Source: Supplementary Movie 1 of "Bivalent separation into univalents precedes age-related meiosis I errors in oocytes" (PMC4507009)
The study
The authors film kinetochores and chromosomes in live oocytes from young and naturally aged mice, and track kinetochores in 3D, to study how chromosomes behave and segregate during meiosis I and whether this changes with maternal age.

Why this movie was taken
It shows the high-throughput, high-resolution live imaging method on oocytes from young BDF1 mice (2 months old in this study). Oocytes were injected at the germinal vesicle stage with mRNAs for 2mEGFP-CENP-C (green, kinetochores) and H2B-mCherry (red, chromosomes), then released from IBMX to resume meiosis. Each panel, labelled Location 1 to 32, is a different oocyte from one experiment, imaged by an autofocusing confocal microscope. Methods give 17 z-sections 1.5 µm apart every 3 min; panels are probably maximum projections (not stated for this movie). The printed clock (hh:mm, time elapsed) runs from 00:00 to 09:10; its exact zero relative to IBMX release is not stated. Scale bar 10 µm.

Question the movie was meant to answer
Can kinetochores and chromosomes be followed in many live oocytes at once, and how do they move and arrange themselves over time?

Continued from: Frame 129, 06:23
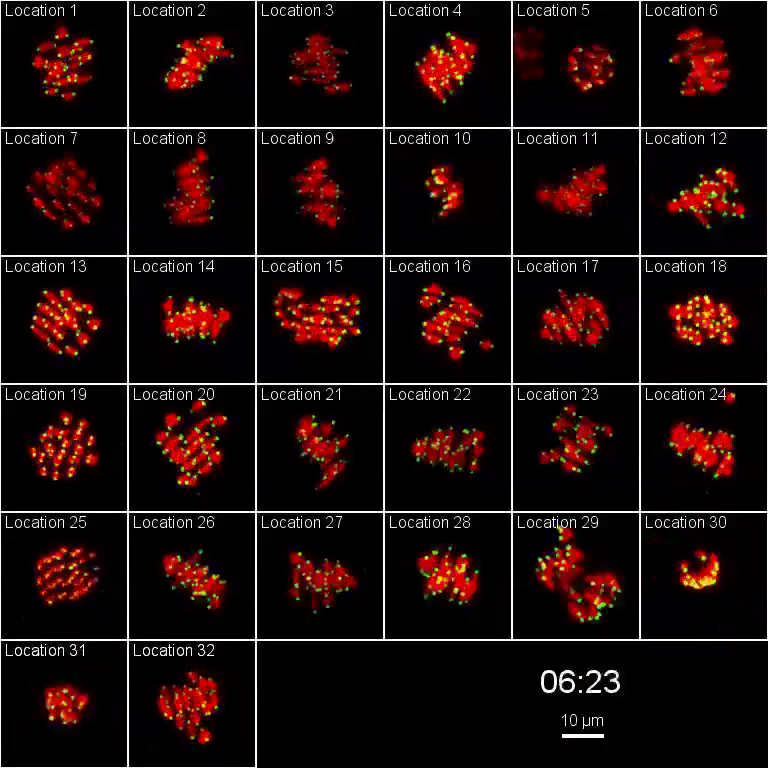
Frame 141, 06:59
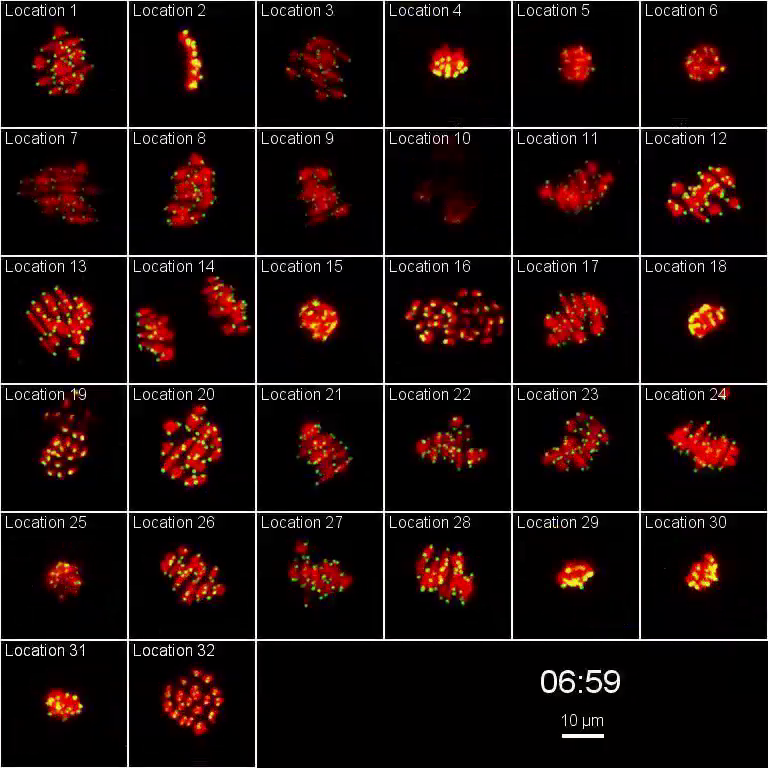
Anaphase I is spreading through the oocytes as each probably releases its homologues on its own schedule. By 06:29, 6, 15 and 25 have begun to separate; 2, 4 and 18 follow by about 06:35, and 14, 16 and 19 by 06:59, bringing the total to about 14 of 32. Location 14 is one irregular band at 06:53, yet its two sets lie well over 10 µm apart six minutes later. Such rapid parting fits switch-like separase activation, with spindle elongation adding to poleward movement.

In 16, the outlier rejoins by about 06:41, then the bivalents form an even disc before dividing, so alignment precedes anaphase closely there. Late 24 still has a distant bivalent and remains undivided.

After separation, chromosomes bunch tightly and CENP-C foci crowd together in 4, 18 and 29. Location 2's set becomes a thin curved plate, probably seen edge-on; a metaphase II plate cannot be claimed. Location 10 fades, probably by leaving the imaged volume.

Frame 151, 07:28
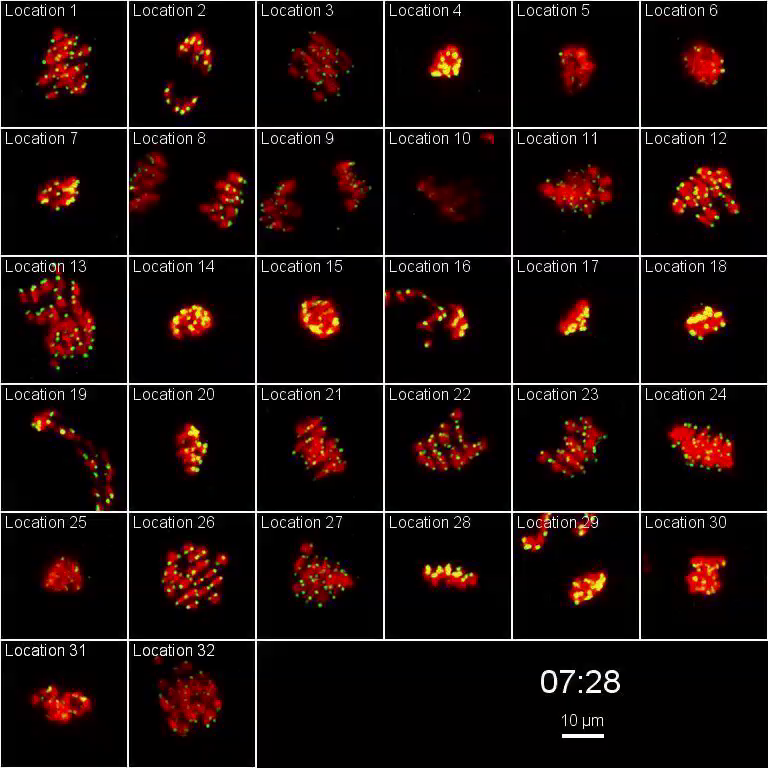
Anaphase I has now begun in about 21 of the 32 oocytes, still on separate schedules. Homologues part in 7 and 17 by 07:05, in 20 and 28 by 07:17, and in 8, 9 and 13 by 07:28. Locations 8 and 9 each hold one group at 07:23, yet five minutes later their sets lie over 15 µm apart; 13 is caught earlier, with its sets still adjacent. Such abrupt release again fits switch-like separase activation.

Separated sets then follow different fates. Those in 7, 14, 17 and 28 bunch tightly, with crowded CENP-C foci, whereas 2, 16 and 19 spread into curved strings. In 29, strings appear beside a compact set, so both behaviours may occur in one oocyte. The strings could be polar-body chromosomes no longer held together by a spindle, but neither membrane nor spindle is labelled.

Undivided 26 and 32 still shift between discs and rows, probably as plates turn. Location 24's distant bivalent moves back to the group, touching it by about 07:11 and merging by 07:14, so even a far-off bivalent can still be recovered.

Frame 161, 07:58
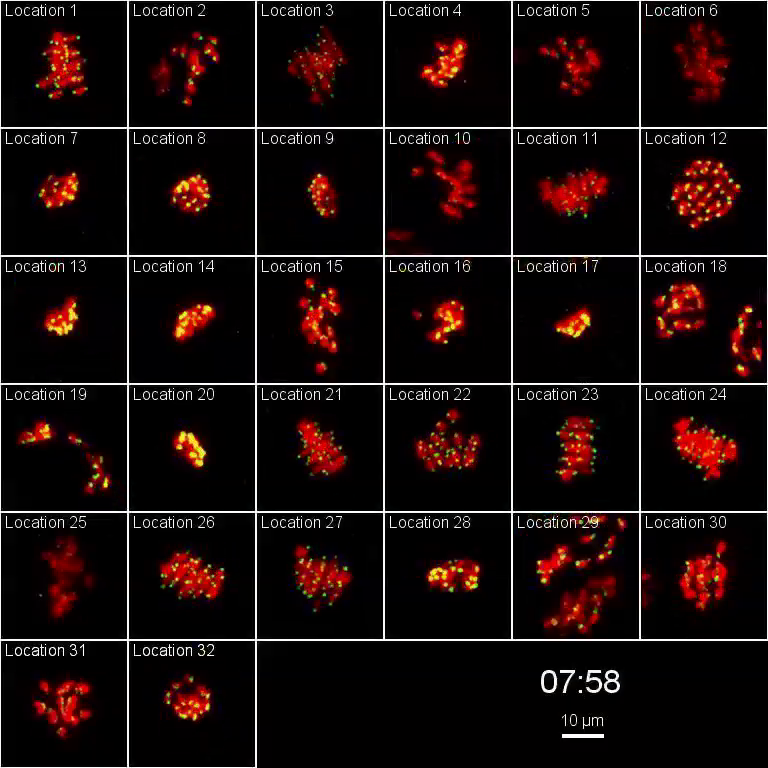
The earliest oocytes to divide are now probably assembling a meiosis II spindle, while later ones are still packing their separated chromosomes together. In mouse oocytes, CDK1 activity falls at anaphase I and then rises again (PMC12214816), so dyads, each a pair of sister chromatids, reattach without rebuilding a nucleus. In 15, 30 and 31, bunched sets loosen into separate H2B lobes roughly 70 to 90 minutes after separating, and 5, 6 and 25 also spread after about 70 to 80 minutes. Such similar delays suggest each oocyte times this step from its own anaphase. Later dividers 7, 9, 13, 17 and 20 remain compact with crowded CENP-C.

In 18, the set opens around a chromatin-poor space by 07:58, while a curved string enters beside it from 07:37. This fits an oocyte set with polar-body chromosomes alongside, though membranes are unlabelled. Location 10's chromatin fades and returns, with two sets in view by 07:34, supporting its having left view.

Location 32 separates homologues by 07:31, bringing the total to 22. Among undivided oocytes, 12 orders into an even disc and 23 into a column flanked by kinetochores, probably metaphase I plates seen from different angles; 22 keeps a protruding bivalent.

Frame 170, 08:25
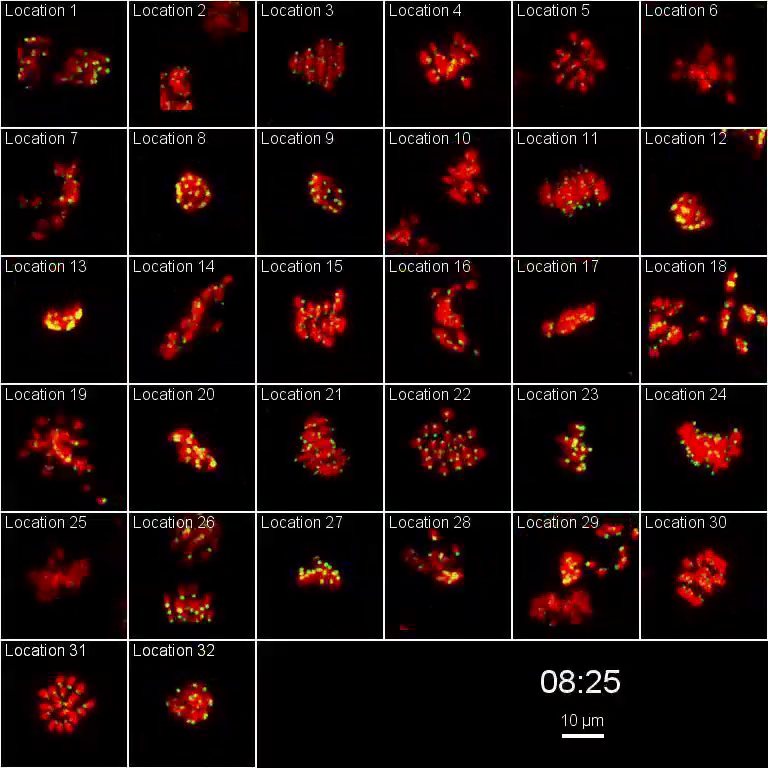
Anaphase I has now reached about 27 of 32 oocytes, and 23 shows its mechanics clearly. By 08:07 its column stretches with CENP-C foci leading outward while chromatin trails between; three minutes later two sets stand apart. Kinetochores are therefore pulled poleward as arms come free, as expected when separase removes arm cohesin. Sets also part in 12 and 27 by 08:04, 26 by 08:16 and 1 by 08:22. Location 12's even disc yields side-by-side sets, so its spindle probably tilted.

Earlier dividers probably progress toward meiosis II. In 31, lobes form a rosette around a central gap, with 5 similar, resembling the prometaphase I ring but now presumably dyads. Sets in 14 and 17 lengthen into bands, whereas 18's chromatin breaks into scattered clumps, whose identity is unclear.

Only 3, 11, 21, 22 and 24 remain undivided. Location 3 sharpens into parallel, stretched bivalents, but 22 keeps its protruding bivalent and 24 bends into a crescent, so alignment is still incomplete there.

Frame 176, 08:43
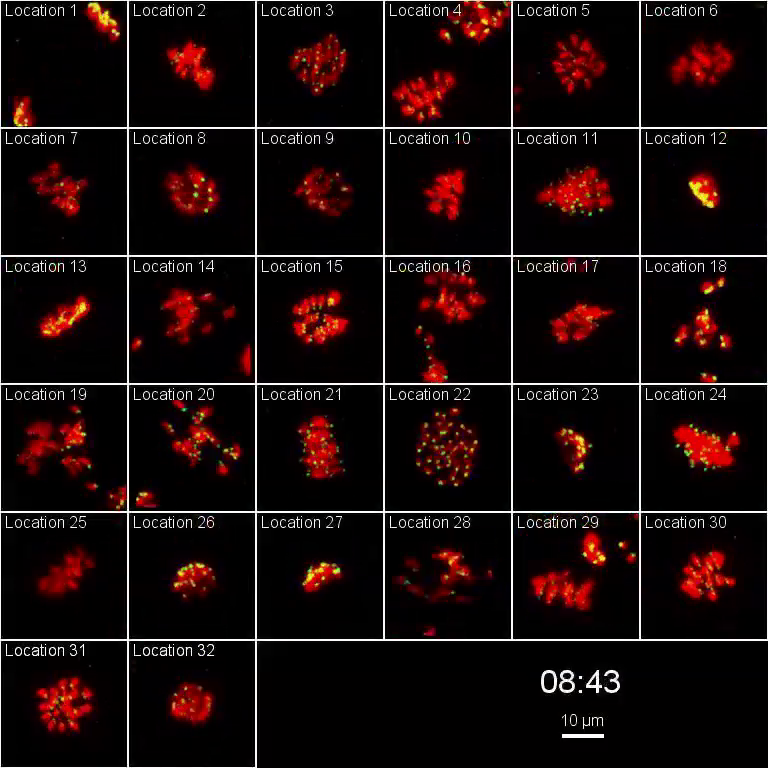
No further oocyte has clearly separated its homologues, but 22 is probably just starting. Its protruding bivalent is drawn in by about 08:28, leaving an even disc, probably a metaphase I plate seen end-on. Between 08:40 and 08:43 the disc widens by about a fifth and about 38 kinetochores spread evenly, as in 12's disc just before its sets parted. Locations 3, 11, 21 and 24 still hold their homologues together, while 24's crescent closes into a compact mass.

Recent dividers carry their homologues farther apart and pack them. In 1, sets about 12 µm apart end nearly 30 µm apart, a steady movement over 18 minutes that fits spindle elongation after the initial parting. Kinetochores crowd along one face in 12, 23 and 26, probably the poleward side.

Earlier dividers advance toward meiosis II: 8 and 9 loosen about 75 minutes after parting, and 17's band broadens into lobes. In contrast, 20's rod breaks into scattered clumps. In 16, 18 and 29, coherent lobed sets lie beside strings or clumps, supporting the oocyte-versus-polar-body interpretation, and 18's clumps are probably polar-body chromosomes, although membranes remain unlabelled.

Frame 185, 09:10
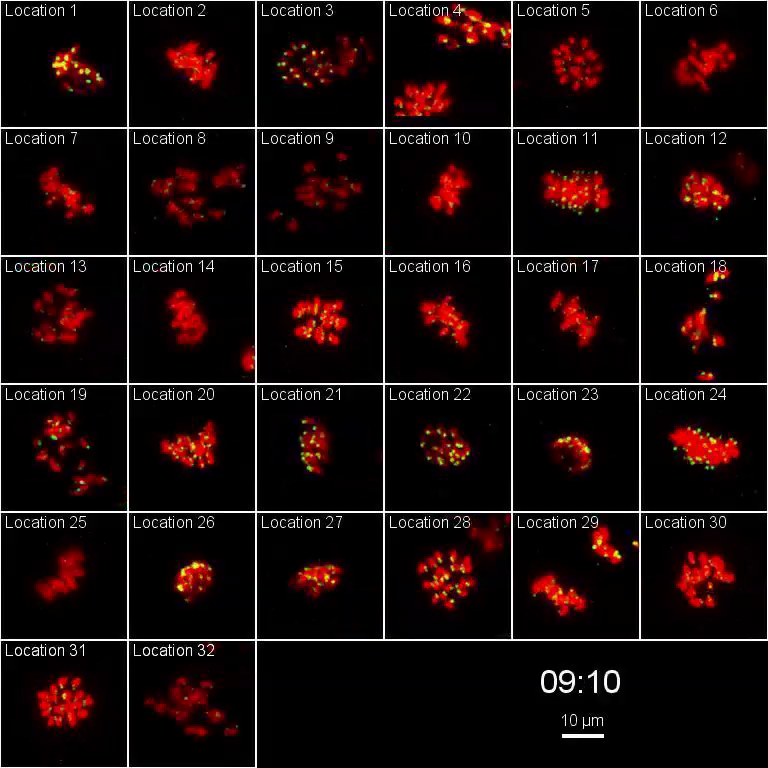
Anaphase I now reaches about 30 of 32 oocytes: homologues separate in 22 by 08:49, in 3 by 08:52 and in 21 by 08:58, nearly three hours after 30 led. In 21, CENP-C foci lie on the outer faces of both sets, again fitting kinetochore-led poleward movement. Only 11 and 24, both slow to condense, remain undivided. Location 11 has kinetochores along both flanks, a probable metaphase I plate; 24 stays a dense mass, so APC/C probably remains restrained there.

Earlier dividers reorganise for meiosis II. Location 14's stray chromosomes gather into a band by 09:01, probably through congression, while 28 forms a rosette of lobed dyads. Location 20's scattered clumps draw together into one cohesive cluster by about 08:58, while its other set briefly shows at the panel's edge, so scattering alone does not mark a polar-body set. Set-specific behaviour is clear in 19, with a coherent band beside scattered clumps, and in 13, where one set loosens while its partner stays tightly packed. In 4, 13 and 29, the loosened or banded set also carries CENP-C foci only about half as bright as its partner's. They are probably oocyte and polar-body sets, though which is which is uncertain in 13.

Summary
Meiosis I must join, align and then part 20 bivalents. At 00:00, chromatin is diffuse and centromeres are probably clustered. Chromatin then compacts between about 00:12 and 01:44, staggered between oocytes, as expected from switch-like CDK1 activation, and CENP-C foci multiply as clusters disperse. By 01:44 many oocytes hold rings of bivalents with kinetochores facing inward, probably a prometaphase belt around unlabelled microtubules. From 02:11, rings become rows of stretched bivalents with kinetochores at opposite ends, implying bipolar tension between homologues held by crossovers and cohesin. Alignment is repeatedly lost and recovered for hours, probably through attachment correction. Anaphase I starts at about 06:02 in location 30 and reaches about 30 of 32 oocytes by 08:58; 11 and 24 remain undivided. Kinetochores lead in 23, consistent with separase releasing arms. Separated sets pack tightly, then most loosen about 65 to 90 minutes after parting into lobes and rosettes (5, 28 and 31 at 09:10), probably dyads entering meiosis II without rebuilding a nucleus.

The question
The movie answers this partly. Chromosomes can clearly be followed in many live oocytes at once, and their sequence is visible: diffuse chromatin (00:00), rings (01:44), stretched rows or discs (04:20), separated homologues (07:28) and regrouping (09:10). Kinetochores are resolved best in oblique discs and rows: at 04:20 about 36 to 39 foci can be counted in 15, 19, 20 and 25, close to the 40 sister-kinetochore pairs expected. In 6, an end-on disc, only about 22 are resolved because homologous kinetochores overlap. Overlap also hides them in compact masses, and some sets leave view (10 at 07:28). Continuous tracking of all 40 is therefore not demonstrated here; it needs the 3D data. Microtubules and membranes are unlabelled, so attachment and polar body identity are inferred. Only young oocytes appear, so ageing cannot be assessed.

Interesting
1. Anaphase order follows resumption order only loosely. Oocytes that compact later tend to divide later (rank correlation about 0.5 in the 30 that divide), yet 30 compacts late and divides first, whereas 24, the last to compact, never divides. In contrast, sets loosen at a fairly constant delay after their own anaphase (median about 77 minutes in 15 oocytes). Anaphase timing may depend on each oocyte's checkpoint or CDK1 level, with later steps timed from APC/C activation. Confidence is moderate; securin or cyclin B1 reporters, with and without MPS1 inhibition, would test this.

2. Sister sets from one oocyte can behave differently: a coherent set lies beside strings or clumps in 19 and 29. Polar-body chromosomes may lose spindle organisation, although 20's clumps regrouped. The difference is clear, but its identity is moderately uncertain; membrane and tubulin markers would settle it.

3. CENP-C foci look bright in packed sets of 7, 14 and 17 at 07:28 but faint by 09:10, while 15 and 28 keep clear foci. Where both sets share a frame, as in 4, 13 and 29, foci on the loosened or banded set are about half as bright at roughly similar H2B signal, so bleaching alone is unlikely. Kinetochores may lose or exchange CENP-C before meiosis II. Confidence is low, since crowding and focal depth also alter signal. Quantification in 3D, reduced-exposure controls and endogenous CENP-C staining would test it.

